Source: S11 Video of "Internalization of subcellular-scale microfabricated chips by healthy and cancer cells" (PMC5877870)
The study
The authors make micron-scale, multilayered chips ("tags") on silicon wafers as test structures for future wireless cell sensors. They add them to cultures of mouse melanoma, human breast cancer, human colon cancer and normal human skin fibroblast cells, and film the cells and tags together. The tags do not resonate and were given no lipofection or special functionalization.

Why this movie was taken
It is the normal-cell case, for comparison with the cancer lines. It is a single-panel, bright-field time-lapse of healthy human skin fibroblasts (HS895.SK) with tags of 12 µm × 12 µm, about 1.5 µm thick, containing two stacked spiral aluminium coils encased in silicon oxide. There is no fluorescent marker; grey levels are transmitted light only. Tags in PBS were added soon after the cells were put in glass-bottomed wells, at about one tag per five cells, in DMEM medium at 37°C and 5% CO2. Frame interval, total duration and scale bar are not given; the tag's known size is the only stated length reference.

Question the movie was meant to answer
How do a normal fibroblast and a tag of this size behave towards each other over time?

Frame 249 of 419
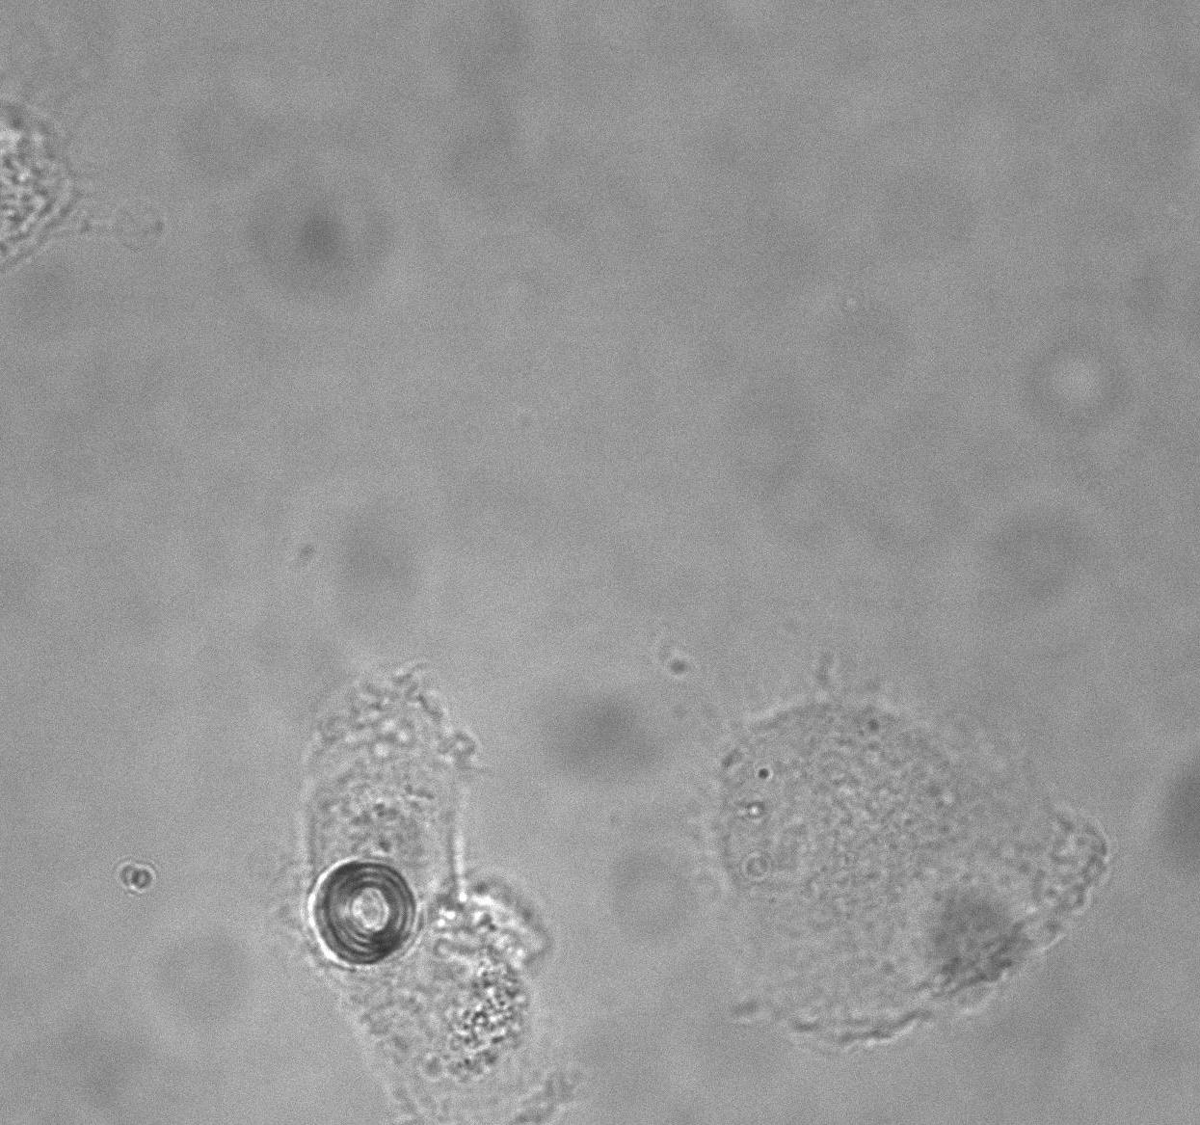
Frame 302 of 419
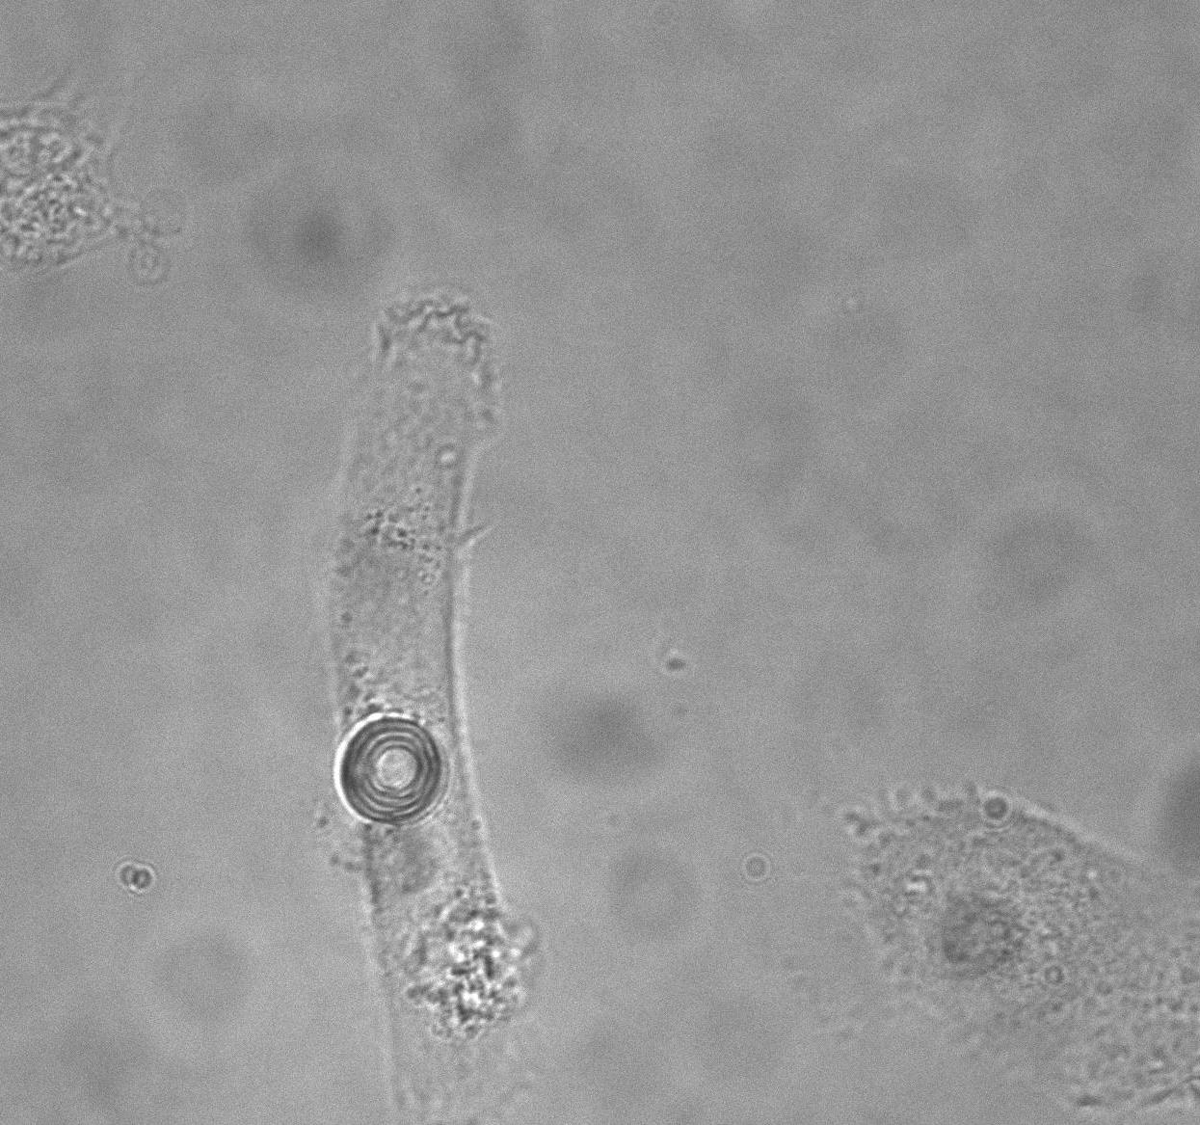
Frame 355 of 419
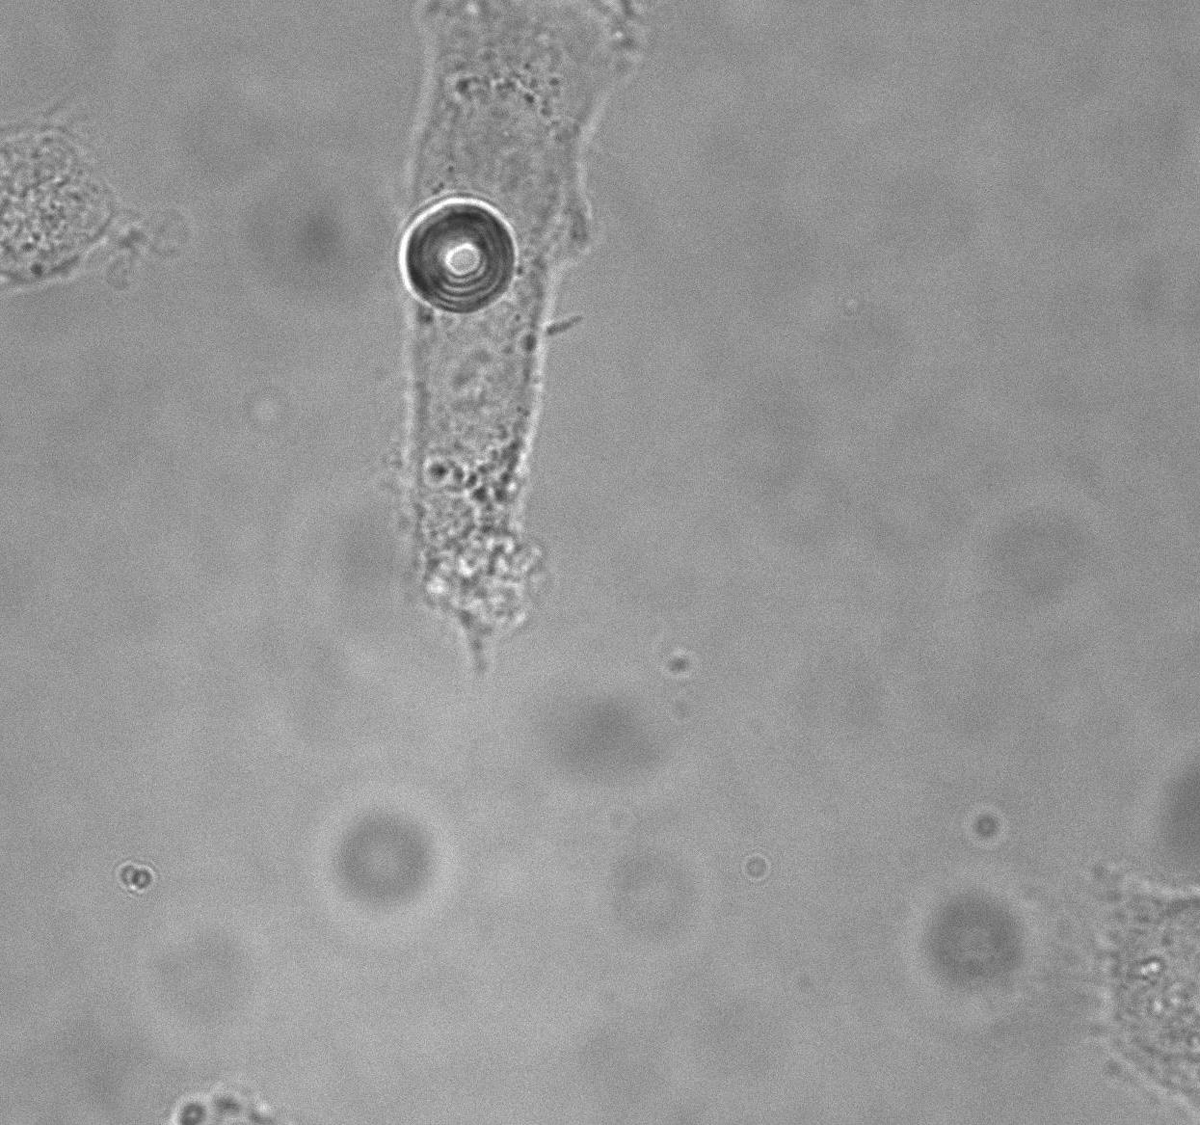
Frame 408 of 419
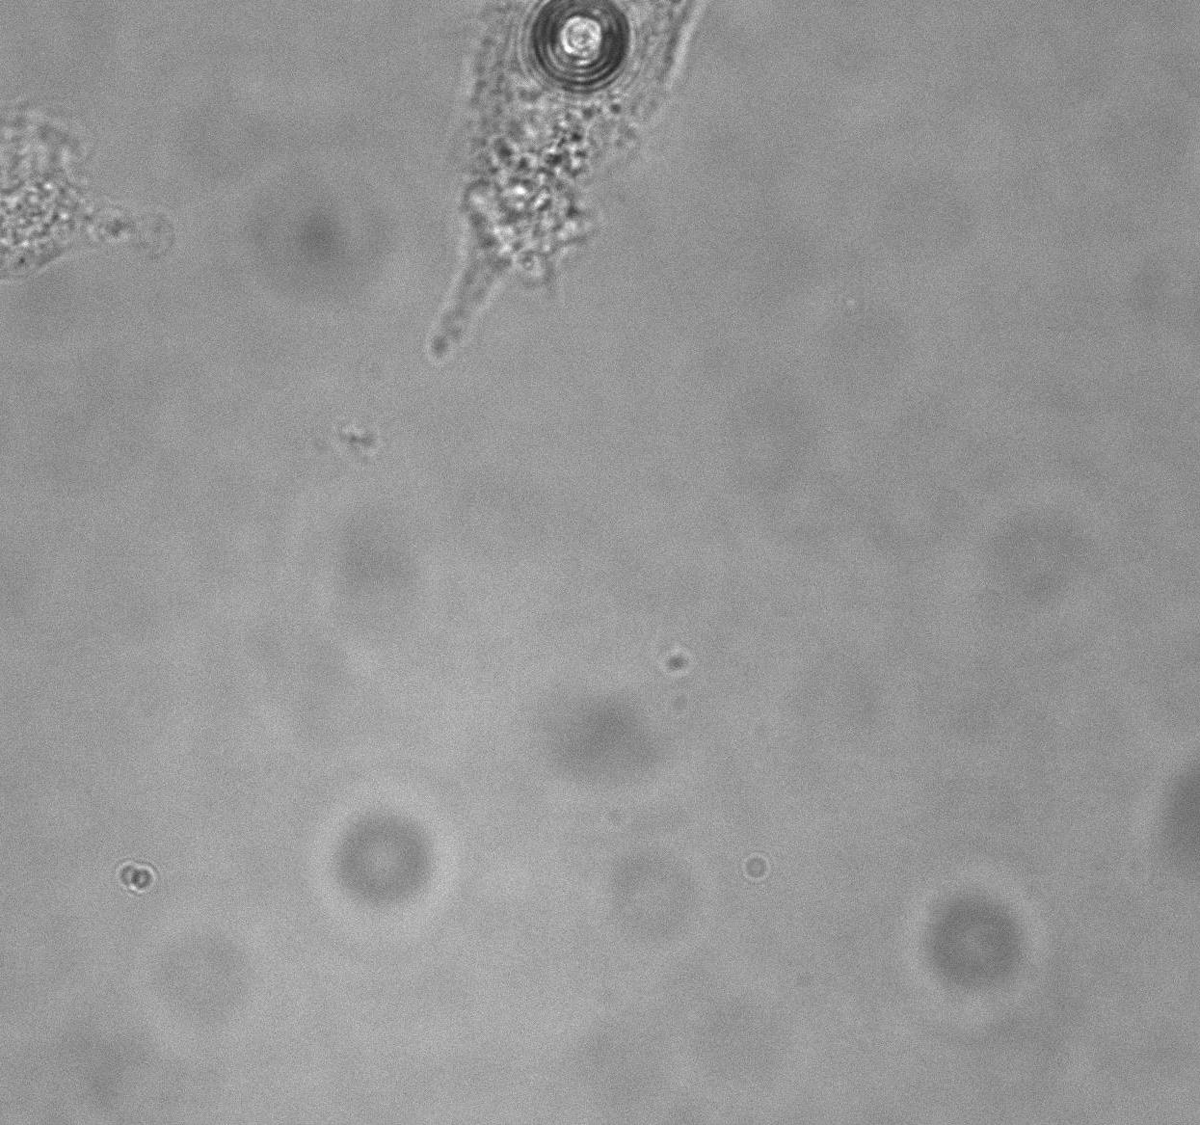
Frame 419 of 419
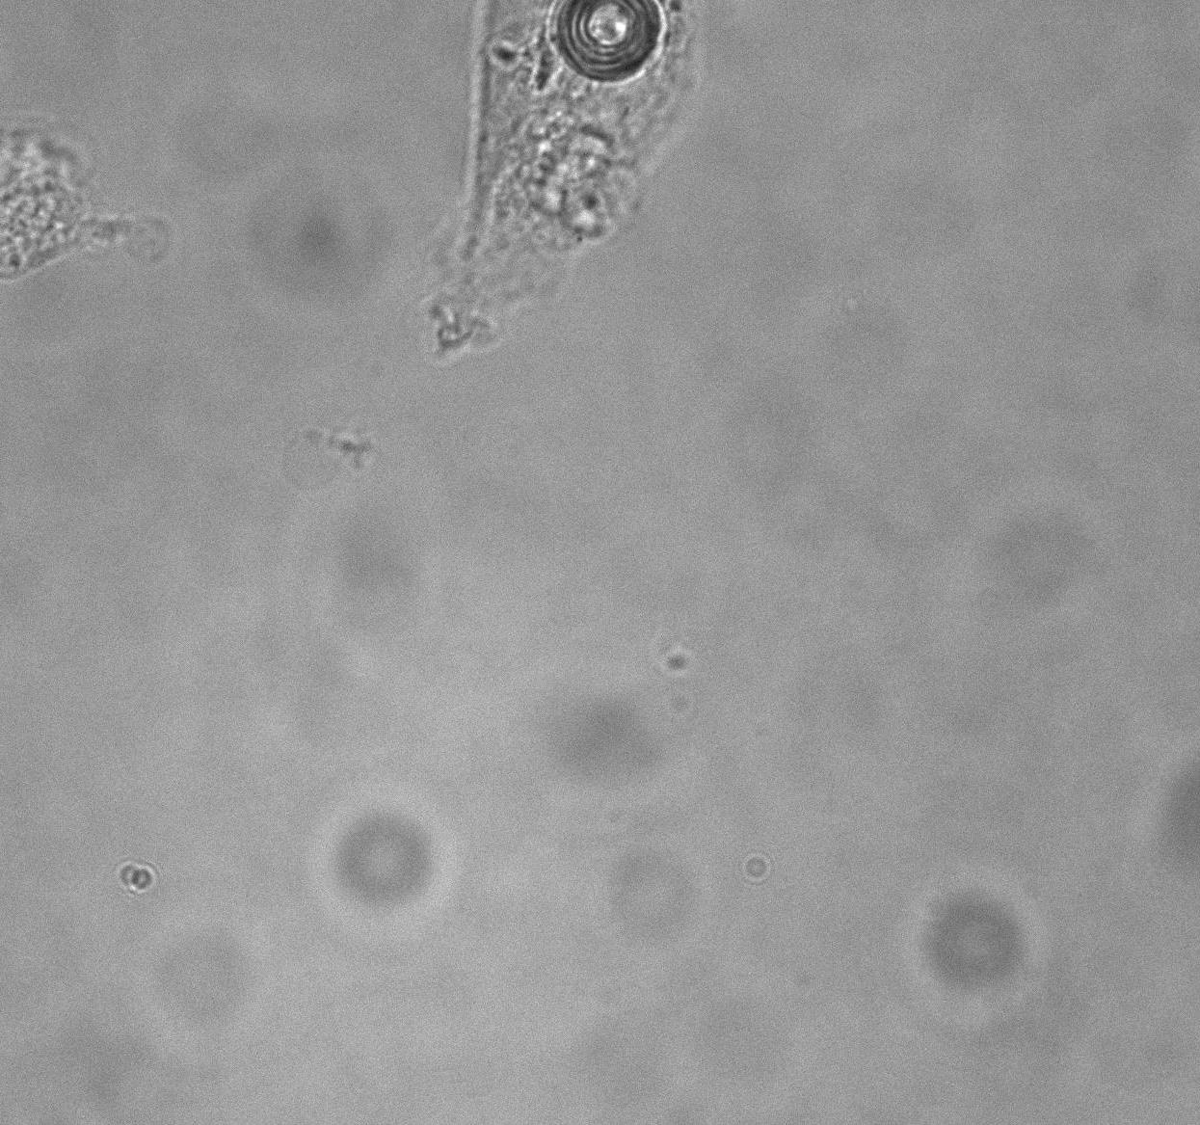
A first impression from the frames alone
Plate moves through the column faster than either end, then the rear catches up. Seen: from about 302 to 335 the plate advances roughly 40 µm by my contact-sheet estimate, while the front gains about 28 µm and the rear granular mass about 15 µm. The plate-to-granules distance roughly doubles (about 22 to 47 µm), then falls back near its start by 383-395 as the rear surges. The cargo is therefore neither fixed to the rear nor only dragged by the front. Inference: it rides with the leader's nucleus or endoplasm, moving in a nucleokinesis-like step. This refines the summary, which links the plate mainly to the rear. A 12 µm rigid plate could serve as a tracer of cell-body translocation.

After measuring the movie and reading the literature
Chip carried in one inchworm step of crawling
In one crawling column of skin fibroblast material, a chip lags while the front extends, then moves forward with the cell body around it faster than either end, and the rear catches up later, as expected for ordinary stretch-and-retract crawling.

This is one event in one column, and the tests that would prove its cause cannot be run: the movie has no nuclear label, no membrane label, no z-stack and no inhibitor.

When a fibroblast crawls, its front usually extends first, its body is pulled after, and its tail lets go last. Here a 12 µm chip marks the middle of that sequence.

The observation holds. Static debris does not move and no frames repeat. Between frames 302 and 335 the chip advances 44 µm, against about 28 µm for the front, 23 µm for the rear granular mass and 17 µm for the trailing edge. The chip-to-rear distance goes from 23 to 43 µm and back to about 23 µm by frame 375. Beyond about 380 the image edge cuts the chip, so the first reader's end point cannot be checked.

The longer track explains the step. From 257 to 296 the front advances at 6-9 px per frame while the chip manages 0.9-3.0. The chip then runs at 10-12. The rear mass speeds up at about 312 and is fastest at 337-348, when the thin tail detaches. The chip outruns the front because it had been left behind. A lagged correlation did not confirm the delay; the order rests on visible onsets.

Does the chip ride with the nucleus? A smooth oval, probably the nucleus, lies directly ahead, with a granule band at its leading side. Chip speed follows the band (r = 0.79, or 0.70-0.74 when re-tracked) and not the rear mass (r = -0.08). But texture behind the chip follows it about as well as texture in the oval (0.73 and 0.77), so nothing singles out the nucleus. The gap to the band opens and closes by at least 60 px, yet oval texture did not outpace the chip at 280-296, so I do not claim that the nucleus pulls away first. 'Moves with the surrounding cell body' is supported; 'nucleokinesis-like' is not. The rear mass comes from a neighbouring cell, so the column may be two cells, and the chip could lie near their boundary or even on top.

None of four other fibroblast movies shows a comparable run, though they are weak tests.

The paper treats this movie only as internalization, and its panels stop at 4 h, before the run. The other fibroblast figures show other cells. Near-steady fronts with jumping rears are established, and nuclei are known to shift within elongated cells. What is new is one example with a chip inside or on the column. The mechanics look ordinary.

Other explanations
1. Nucleokinesis step with the plate riding specifically on the nucleus: 12%. For: plate speed follows the granule band in 298-363 (r = 0.79, above the circular-shift 95th percentile of 0.40; 0.70-0.74 on re-tracking). Against: texture behind the plate follows it almost as well (0.73); the plate-to-band gap changes by at least 60 px in the run.
2. Plate at the boundary of two tandem cells, or in the follower: 25%, can hold together with the main explanation. For: the rear granular mass comes from the neighbouring rounded cell; a second oval-like region lies behind the plate from about 311. Against: the side edges run unbroken past the plate. Bright field cannot settle it.
3. Plate on the upper surface: 10%. Against: retrograde surface flow would make it lag, not outrun the front. No z data exclude it.
4. Motor transport of a plate-bearing vacuole: 5%. For: the plate moves 2 px/frame faster than its surroundings at 312-336. Against: it speeds up together with texture on both sides.
5. Drift, splice or tracking error: under 2%.

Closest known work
Nearest: PMC11062138 (opened, passages read), review of mesenchymal cells on 1D lanes: front, nucleus and back tracked separately, near-steady fronts with oscillating backs, stick-slip, changing length. Same: near-steady front and delayed rear jump. Differs: patterned lanes, no large internal object. Left as new: only that a 12 µm chip shows the same sequence once.
PMC3972233 (opened, passages read): nuclei shift within elongated glioma cells and, by citation, primary fibroblasts. Differs: oscillation, no cargo.
PMC8446022 (opened, passages read): microchips in HeLa cells for labelling and trapping; no chip position relative to front, nucleus or rear in the passages read.
PMC6863396 and PMC7490296 (abstract openings only): rear retraction under membrane-tension control; saltatory cell-body translocation in neurons.

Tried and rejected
My earlier reading, that the apparent nucleus draws away from the plate before the run, is withdrawn as a claim. The granule band does draw away, but texture in the oval moved no faster than the plate at 280-296 (2.3 against 3.2 px/frame); at 262-279 it was slightly faster (2.2 against 0.8). The oval may lengthen, the band may not be its edge, or the patch may be held by the column's side edge.
Texture matching is weak for the band patch throughout (mean score 0.34-0.63) and for the oval after 337 (few steps pass), so late values are not used.
First debris fiducial used wrong coordinates, redone. First front tracker was noisy, replaced. Band tracking before about 296 jumped in the first version. Lagged plate-rear correlation gave no usable delay. Most literature searches returned unrelated papers; none found a chip tracked inside a crawling fibroblast.

